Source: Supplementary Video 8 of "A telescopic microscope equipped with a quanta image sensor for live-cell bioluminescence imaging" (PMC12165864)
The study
The authors build a bioluminescence microscope (the QIScope) around a quanta image sensor camera and test it on living cells, including mouse embryonic fibroblasts (MEFs) carrying luciferase reporters aimed at different cell compartments.

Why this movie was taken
It is one of the examples of filming the inside of cells and the space between them at the same time. The MEFs stably express NanoLuc luciferase fused to CD63, a tetraspanin used as a marker of exosomes and multivesicular bodies. Light comes from the luciferase and its substrate (Nano-Glo Live Cell Substrate), with no excitation light. Single channel in false colour, apparently dark purple for weak signal to pale yellow for strong. Contrast is set high to show faint signal, so cell bodies look saturated. Frames are denoised by a neural network. Exposure 2 s; the printed clock (apparently min:s) runs from 00:00 to 03:12. Scale bar 30 µm. The white arrow marks a thin link between two cells that the authors call a tunneling nanotube.

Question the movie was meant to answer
How does the CD63 signal in and around the link between the two cells behave over time?

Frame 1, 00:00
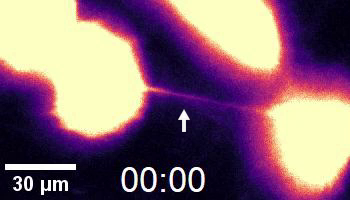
These fibroblasts carry CD63, a four-pass membrane protein that normally cycles between the plasma membrane, late endosomes and multivesicular bodies. When a multivesicular body fuses with the cell surface, it releases its internal vesicles as CD63-bearing exosomes. Here NanoLuc fused to CD63 makes light wherever the fusion protein meets substrate, so the signal reports CD63-bearing membrane but cannot by itself separate surface membrane from vesicles. The movie asks whether that membrane stays put or moves along the link between two cells. In other cells, tunneling nanotubes are actin-supported membrane tubes that can carry endosomes and other cargo.

At the start, two cells are joined by a nearly straight link spanning roughly 50 µm, and each cell's edge is drawn to a point where it attaches, which suggests the link is under tension. CD63 is present along its whole visible length, strongest near the left-hand cell and fading toward the other, with no distinct packet yet. The stronger end may hold more membrane or CD63 cargo, or simply be thicker or better focused. A retraction fibre or late division bridge could look similar, and open continuity between the cells is not shown. The cell bodies are saturated, so their internal CD63 compartments cannot be read, and the surrounding haze may be partly out-of-focus light.

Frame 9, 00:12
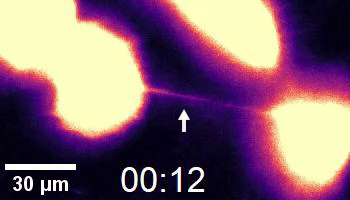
Over these 12 seconds the link holds steady: it stays straight and attached at the same drawn-out points on both cells, so whatever supports it, probably an actin core under membrane tension, neither gives way nor noticeably shortens. CD63 remains spread along the tube and still fades away from the left-hand cell. Slight unevenness along it does not travel consistently from one moment to the next, so I would not call it cargo.

Motor-driven endosomes in other cells often move at around 0.5–1 µm/s, so a bright one could have covered roughly 6–12 µm here. None stands out. The steady signal fits CD63 in the tube's own membrane, where molecules could diffuse without changing the overall pattern, but dim or stationary vesicles would look similar. The persistent gradient argues against a brief fluctuation, without telling us whether it reflects CD63 density, tube thickness or focus.

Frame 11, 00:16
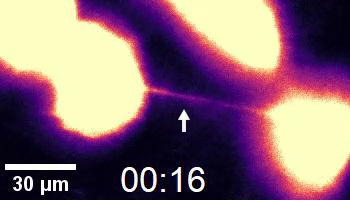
The cells and their link show no real change of their own here; the whole field simply gets brighter. CD63-NanoLuc light rises by about 9% over these 4 seconds, in all three cells and even in the empty background, and by nearly the same proportion in dim and bright places. The right-hand cell's saturated rim and the drawn-out point where the link attaches spread by 1–2 µm because more of each edge now passes the display limit. Real edge advance at that rate would be well over 10 µm/min, whereas fibroblast protrusions typically advance about a micrometre per minute. A proportional rise everywhere points to detection or display scaling. New CD63 synthesis would be far too slow, redistribution of membrane in one cell would not lift the others, and a focus change would sharpen some edges and blur others.

The tube remains straight and attached, and still fades away from the left-hand cell. No packet enters or leaves it, so the extra signal at its right end is not arriving cargo.

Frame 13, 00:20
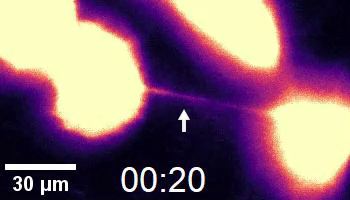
The extra CD63-NanoLuc light fades again within these 4 seconds, by about 8% across the whole field. The rims of all three cells draw in together, the right-hand one by about 1–2 µm, undoing the spread at 00:16. Fibroblast edges cannot advance and retract that far within seconds, and a shared drop of this kind is a change in detected brightness, not a redistribution of CD63 membrane within one cell.

The link stays straight and anchored to both cells, with CD63 still strongest near the left-hand cell. Its brightest stretch may be starting to edge off the base: its centre shifts by roughly half a micrometre, and the first few micrometres beside the cell no longer outshine the stretch just beyond. That is barely above the measurement scatter, so it is only a hint of movement. CD63 spread through the tube's own membrane and a patch of mobile material at the base are both still possible.

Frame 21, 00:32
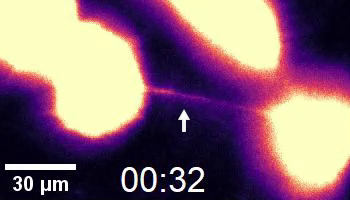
The CD63-rich stretch at the left-hand cell's base is moving off along the tube. From 00:20 to 00:32 its centre travels from about 4.5 to 7 µm from the cell, roughly 0.2 µm/s, and its leading end moves from about 9 to 11 µm. A dimmer gap begins to open between it and the cell. The shift builds up over the whole interval, before the light changes at its end, so a brightness fluctuation cannot explain it. This is what CD63-bearing membrane or vesicles leaving the base would look like, although the material was already in the tube and its exit from the cell's interior was not seen.

In the last few seconds the whole field brightens by about 10%, and the rims of all three cells spread by a micrometre or two. The tube brightens with everything else, so this is again a shared change in detected light and not added CD63. The tube remains straight and anchored, so its mechanical support has not visibly changed.

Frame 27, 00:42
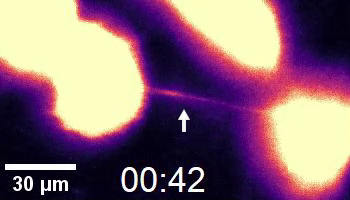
The CD63-rich segment is now moving clearly along the tube, away from the left-hand cell, and faster than before. Its centre advances nearly 4 µm in 10 seconds, from about 7 to 11 µm, at a fairly steady 0.35–0.4 µm/s. The tube behind it, next to the left-hand cell, dims as it goes, and the drawn-out point of that cell's edge rounds off by a micrometre or two. The base therefore loses CD63-bearing material as the segment leaves. Diffusion alone should broaden and flatten such a patch in place, so a shift with an emptying rear favours transport.

This speed is within the range of motor-driven vesicles in other cells. The segment spans about 7–8 µm, too long for one typical endosome, so it is probably a cluster of vesicles or a membrane swelling sliding along the tube. It came off the base, but whether it came from inside the left-hand cell was not seen. The tube stays straight and anchored, and nothing has reached the right-hand cell.

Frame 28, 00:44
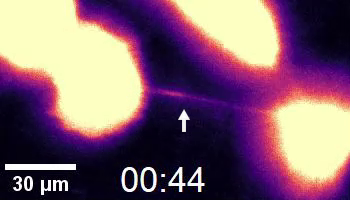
The CD63-rich segment keeps moving through a sudden drop in light. Everything dims by about 14% in these two seconds: all three cells, the haze, the tube and the empty background, by the same proportion. The cells' saturated rims draw in by 1–3 µm as a result. Several cells cannot retract together that fast, and a focus change would not darken sharp edges and empty background equally, so this is a change in detection or display brightness, not loss of CD63.

The segment remains the tube's strongest stretch, about 8–9 µm long and separated from the left-hand cell by a fainter length. Its centre gains just under 1 µm, close to what the preceding 0.37 µm/s predicts, so there is no sign of a stop. A change of position that survives a uniform dimming is what real movement of CD63-bearing membrane should show. The tube stays straight and anchored, and nothing has visibly reached the right-hand cell.

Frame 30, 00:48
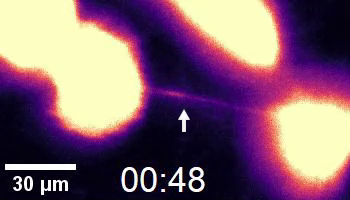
The CD63-rich segment continues along the tube, away from the left-hand cell, somewhat more slowly than before. Its centre gains about 0.8 µm in these 4 seconds, roughly 0.2 µm/s, and its rear end moves forward by about 2 µm. The movement has eased since 00:42 but has not stopped. A motor-pulled vesicle cluster meeting more drag in the narrow tube, or membrane flow losing force, would both slow like this, and the movie cannot separate them.

The segment looks less sharply bounded because the field is still in the dim state that began at 00:44; its own share of the light is little changed. Nothing here suggests that its CD63 is spreading out through the tube membrane. Beyond it, the tube carries only faint CD63 toward the right-hand cell, with no separate packet running ahead. The tube remains straight and anchored at both ends, so the slower pace is not accompanied by any visible slackening or break.

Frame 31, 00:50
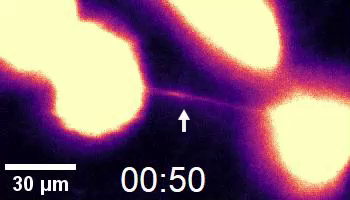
The CD63-rich segment is still moving slowly along the tube while the field's brightness returns. All three cells, the tube and the background brighten together by about 19%, undoing the drop at 00:44. The saturated rims spread by 1–4 µm as a result. Such a proportional change everywhere reflects detection or display scaling, not protrusion or new CD63.

The segment brightens with the rest, and its centre gains about half a micrometre, in line with the 0.2 µm/s of the preceding seconds. It has kept that pace across both the drop and the recovery, so neither light change created the movement. It remains one coherent stretch about 7 µm long, as a vesicle cluster or membrane swelling carried as a unit would.

Between the segment and the right-hand cell, the tube is now easier to follow as one thin, unbroken line. With no packet moving along it, this probably reveals CD63 already in the tube's membrane. It confirms that the link still spans the gap, though not that its interior is open to both cells.

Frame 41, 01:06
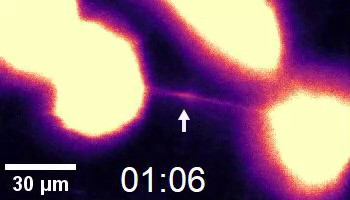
The CD63-rich segment keeps moving away from the left-hand cell. Its centre advances about 3.5 µm in 16 seconds, an average of 0.23 µm/s and much the same pace as in the seconds before 00:50. It is slightly slower until about 00:56 and quicker around 00:58–01:02. It now lies about 16 µm along the tube, roughly a third of the way across. The cells' rims end almost where they began, so neither cell drift nor a shared light change accounts for this shift.

The tube behind the segment is fainter and more diffuse, while the segment itself remains one stretch about 8 µm long, with a faint flare toward its leading half. CD63 diffusing freely in the membrane should spread by a few micrometres in this time without shifting its centre, so this favours a vesicle cluster or bulge moving as a unit. Motors, perhaps myosin on actin, could drive it, but membrane flow or a sliding bulge remains possible. The tube stays straight and anchored, and no CD63 packet has reached the right-hand cell.

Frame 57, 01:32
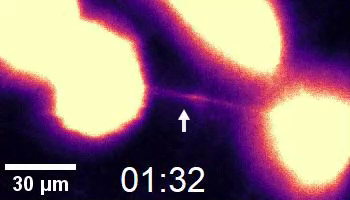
The CD63-rich segment keeps moving away from the left-hand cell, a little more slowly. Its centre gains about 4.5 µm in 26 seconds, or roughly 0.19 µm/s, compared with 0.23 µm/s in the preceding interval. The advance is nearly continuous, easing for a few seconds around 01:24–01:30. It now lies about 21 µm along the tube, some 40% of the way across. The cells' rims shift by far less, so neither cell drift nor a shared light change explains it.

The segment has lengthened slightly, to about 9 µm, but its core is about as bright as at 01:06, so it is not dissolving into the tube membrane. A faint widening below and ahead of it travels with it, suggesting cargo or a membrane bulge that distends the tube, although blur could exaggerate its width. The gradual slowing could reflect drag in a narrow tube, weakening motor pull or a membrane flow that is running down. The tube stays straight and attached, and the segment remains well short of the right-hand cell.

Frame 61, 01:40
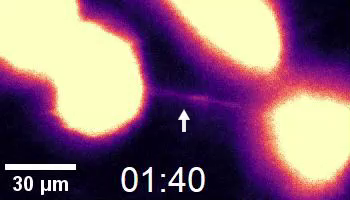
The CD63-rich segment creeps on, still away from the left-hand cell. Its centre gains about 1.3 µm in 8 seconds, roughly 0.17 µm/s, close to the pace of the last interval. It stays compact, as a vesicle cluster or membrane bulge held together in the tube would. A shift of this size is only a few times the measurement scatter, but it continues the same line.

In the last two seconds the whole field dims by about 7%. The saturated rims of all three cells draw in, the right-hand one by about 1–2 µm, and the background falls in proportion. This is another shared change in detected light. The segment dims with it, so no loss of CD63 can be read from this step alone. The tube remains straight and traceable beyond the segment, with no visible delivery to the right-hand cell.

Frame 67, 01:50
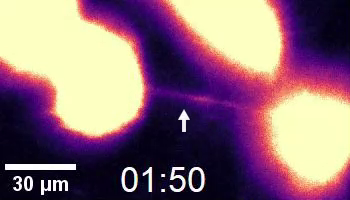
The CD63-rich segment has slowed to about 0.1 µm/s, still moving away from the left-hand cell. Its centre gains just under 1 µm in 10 seconds, and it now lies roughly 23 µm along the tube, just short of halfway.

The field brightens again by about 6–8%, and the right-hand and upper cells' rims spread by about a micrometre. The segment gains little beyond this shared recovery, so there is no sign that CD63 is being added to it. It remains a stretch about 7–8 µm long, as expected of vesicles or bulged membrane moving together. Such slow movement could be drag-limited motor transport or sluggish membrane flow; speed alone cannot decide.

Ahead of it, CD63 is faintly visible almost to the right-hand cell's drawn-out edge, but no second packet advances steadily there. The tube stays straight, and nothing has visibly been delivered.

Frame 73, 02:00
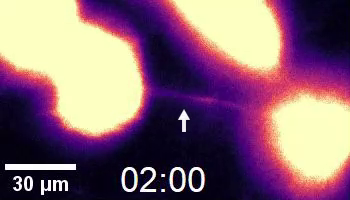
The CD63-rich segment picks up speed again and reaches about halfway across, roughly 25 µm along the tube. Its centre gains about 2 µm in 10 seconds, or around 0.2 µm/s, and most of that gain was made by 01:58, before the light dropped, so the drop does not explain it. The segment has kept one direction for well over a minute with no sustained backward movement. That argues against random wandering and favours motors with a consistent polarity or a sustained membrane flow, perhaps driven by a tension difference between the cells.

At 02:00 the whole field dims by about 9%, background included, and all three cells' rims draw in, so most of the segment's sudden dimming is a shared change in detected light. Even allowing for that, the segment is somewhat weaker than at 01:50, which could mean that it is losing CD63 or leaving focus. The tube remains straight and attached, and nothing has reached the right-hand cell.

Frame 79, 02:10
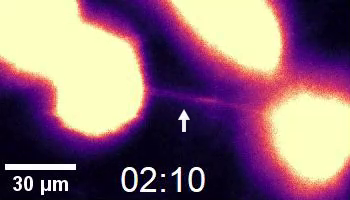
The CD63-rich segment loses light during this interval while it creeps on. The field brightens again by about 8% at 02:06, background and all three cells together, but the segment does not recover with it. Relative to the field, its excess over the adjoining tube falls by roughly a third from 01:50 to 02:10. CD63 may be spreading into the tube membrane, or the segment may be rising out of focus; the tube behind it gains no light, which gives no support to spreading rearward.

The segment now lies about 26 µm along the tube, halfway across. Its centre gains only about half a micrometre between 02:00 and 02:10, but the 02:00 position is uncertain because it falls on the dim frame. Measured from 01:58, the gain is about 1.4 µm, or roughly 0.1 µm/s, so a slowing is likelier than a true stop. It remains a discrete stretch several micrometres long. The tube stays straight and attached, with no separate packet ahead and no evidence of delivery.

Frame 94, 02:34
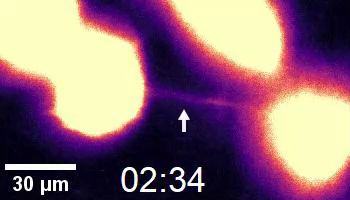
The CD63-rich segment continues away from the left-hand cell, a little past halfway. Its centre gains nearly 4 µm in 24 seconds, about 0.16 µm/s, from roughly 26 to 30 µm along the tube. It is slower until about 02:22 and quicker from then to 02:30, so its pace varies without stopping or turning back. The cells' rims move much less than this.

Movement kept in one direction at an uneven pace suggests polarised transport, probably by motors pulling against drag or by sluggish membrane flow under a sustained tension difference. The segment has not regained the light it lost before 02:10, even with the field bright. By 02:30–02:34 it looks dimmer and more drawn out still, which could mean that vesicles within it are separating or membrane is spreading, but this last change is near the usual scatter. The tube stays straight and attached, and the right-hand cell has not visibly received CD63 from the segment.

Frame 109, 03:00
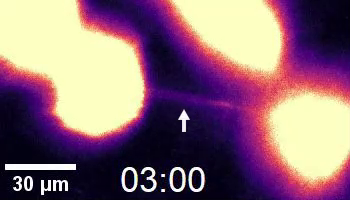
The CD63-rich segment keeps travelling away from the left-hand cell and is now close to two thirds of the way across, near 33 µm along the tube. Its centre gains about 3.5 µm in 26 seconds, or roughly 0.14 µm/s, advancing fairly evenly through the interval. The cells' rims end almost where they began, so neither cell drift nor a light change explains the shift.

The segment is compact again at 03:00, about 6–7 µm long, so the drawn-out look at 02:30–02:34 was probably flicker, not vesicles separating. It has moved about 17 µm since 01:06 without becoming longer, which is hard to reconcile with CD63 diffusing freely, although it is now clearly weaker than it was then. Vesicles or a membrane bulge carried as a unit fit better, with some CD63 lost on the way or a change in focus; motors and membrane flow remain indistinguishable.

The segment is entering the right-hand cell's haze, which will make any arrival harder to see. The tube stays straight and attached, and delivery is not yet visible.

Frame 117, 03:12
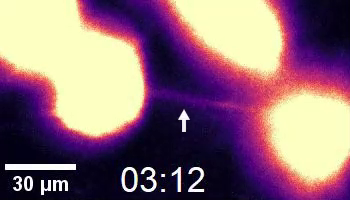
The CD63-rich segment holds its place for about 8 seconds, near 33 µm along the tube, then appears to advance about another micrometre by 03:12. Both are close to the measurement scatter, so the hold may be another slow stretch and the final step is not a confirmed run. The segment also looks more drawn out toward the right-hand cell at the end. The stretching could mean that vesicles are separating or that a membrane bulge is flattening, but a similar look at 02:30–02:34 reversed, and the right-hand cell's haze now lowers its contrast.

The recording ends with the segment nearly 35 µm along, still some 15–18 µm short of the right-hand cell's saturated edge, and the tube straight and attached. Since 01:06, CD63-bearing material has moved some 18 µm in one direction at an average of about 0.14 µm/s, losing about half its light on the way. That supports transport along the link, probably of clustered vesicles or a membrane bulge. Its driving force, its transfer into the right-hand cell and open continuity between the cells remain undemonstrated.

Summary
CD63 is a membrane protein that cycles between the cell surface and multivesicular bodies, so its NanoLuc light reports CD63-bearing membrane, whether surface or vesicle. Two fibroblasts stay joined throughout by a straight link about 50 µm long. At 00:00 CD63 runs along the link and is strongest in the first 7 µm or so beside the left-hand cell. From about 00:16–00:20 this bright stretch moves off its base. It lies near 7 µm at 00:32, 16 µm at 01:06, 25 µm (halfway) at 02:00 and almost 35 µm at 03:12, always going away from the left-hand cell. It is fastest around 00:32–00:42 (about 0.37 µm/s), slows to 0.2 µm/s by 00:50 and averages 0.14 µm/s after 01:06. Its pace is uneven, but no clear stop or reversal stands out. It remains a stretch 6–9 µm long, so its CD63 probably moves as clustered vesicles or a membrane bulge, not as freely diffusing molecules. It loses about half its light, mostly between 01:50 and 02:10. The rapid rim changes were uniform brightness steps of the whole field, background included, so they reflect detection or display and not the cells.

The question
Partly answered. The CD63 signal inside the link is not static: one segment leaves the left-hand base and covers about 30 µm in three minutes, while the cells' edges barely shift. Fainter CD63 persists along the rest of the tube, probably in its membrane. Around the link, the haze beside the upper and right-hand cells slowly brightens, and some of their edges spread by 1–3 µm. This could be brighter cells, slow spreading or out-of-focus light, and it hides any released exosomes. The movie does not show the segment leaving the left-hand cell's interior, its arrival in the right-hand cell, whether it travels inside or on the tube, or whether the tube is open at both ends.

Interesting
First, the tube's base loses CD63 as the segment leaves and does not visibly refill, and the left-hand cell's drawn-out point rounds off between about 00:30 and 00:50. The right-hand attachment changes little. The point may therefore have been part of the departing material, or tension at that anchor may have eased. Moderately sure of the timing, unsure of the cause; unsaturated imaging with a membrane dye and an actin label would check.

Second, the movement is one-way and slows progressively. Theory predicts that large bodies diffuse extremely slowly in narrow membrane tubes and need active propulsion, such as motors, polymerising filaments or tension or pressure differences (PMC6334941). The speed is above the 1–5 µm/min reported for actin retrograde flow, which carries surface-bound particles along thin protrusions (PMC2518865), so simple riding on such flow is less likely. Motors or a tension-driven flow that runs down remain possible. Fairly sure of the direction and slowing; inhibiting myosin or depolymerising microtubules, with a luminal vesicle marker, would test the cause.

Third, the segment fades while staying compact, and the tube behind it becomes broader and dimmer. CD63 could be shed on the way, or the link could be leaving focus. Low confidence in either; a second membrane marker and a focal series would separate them.

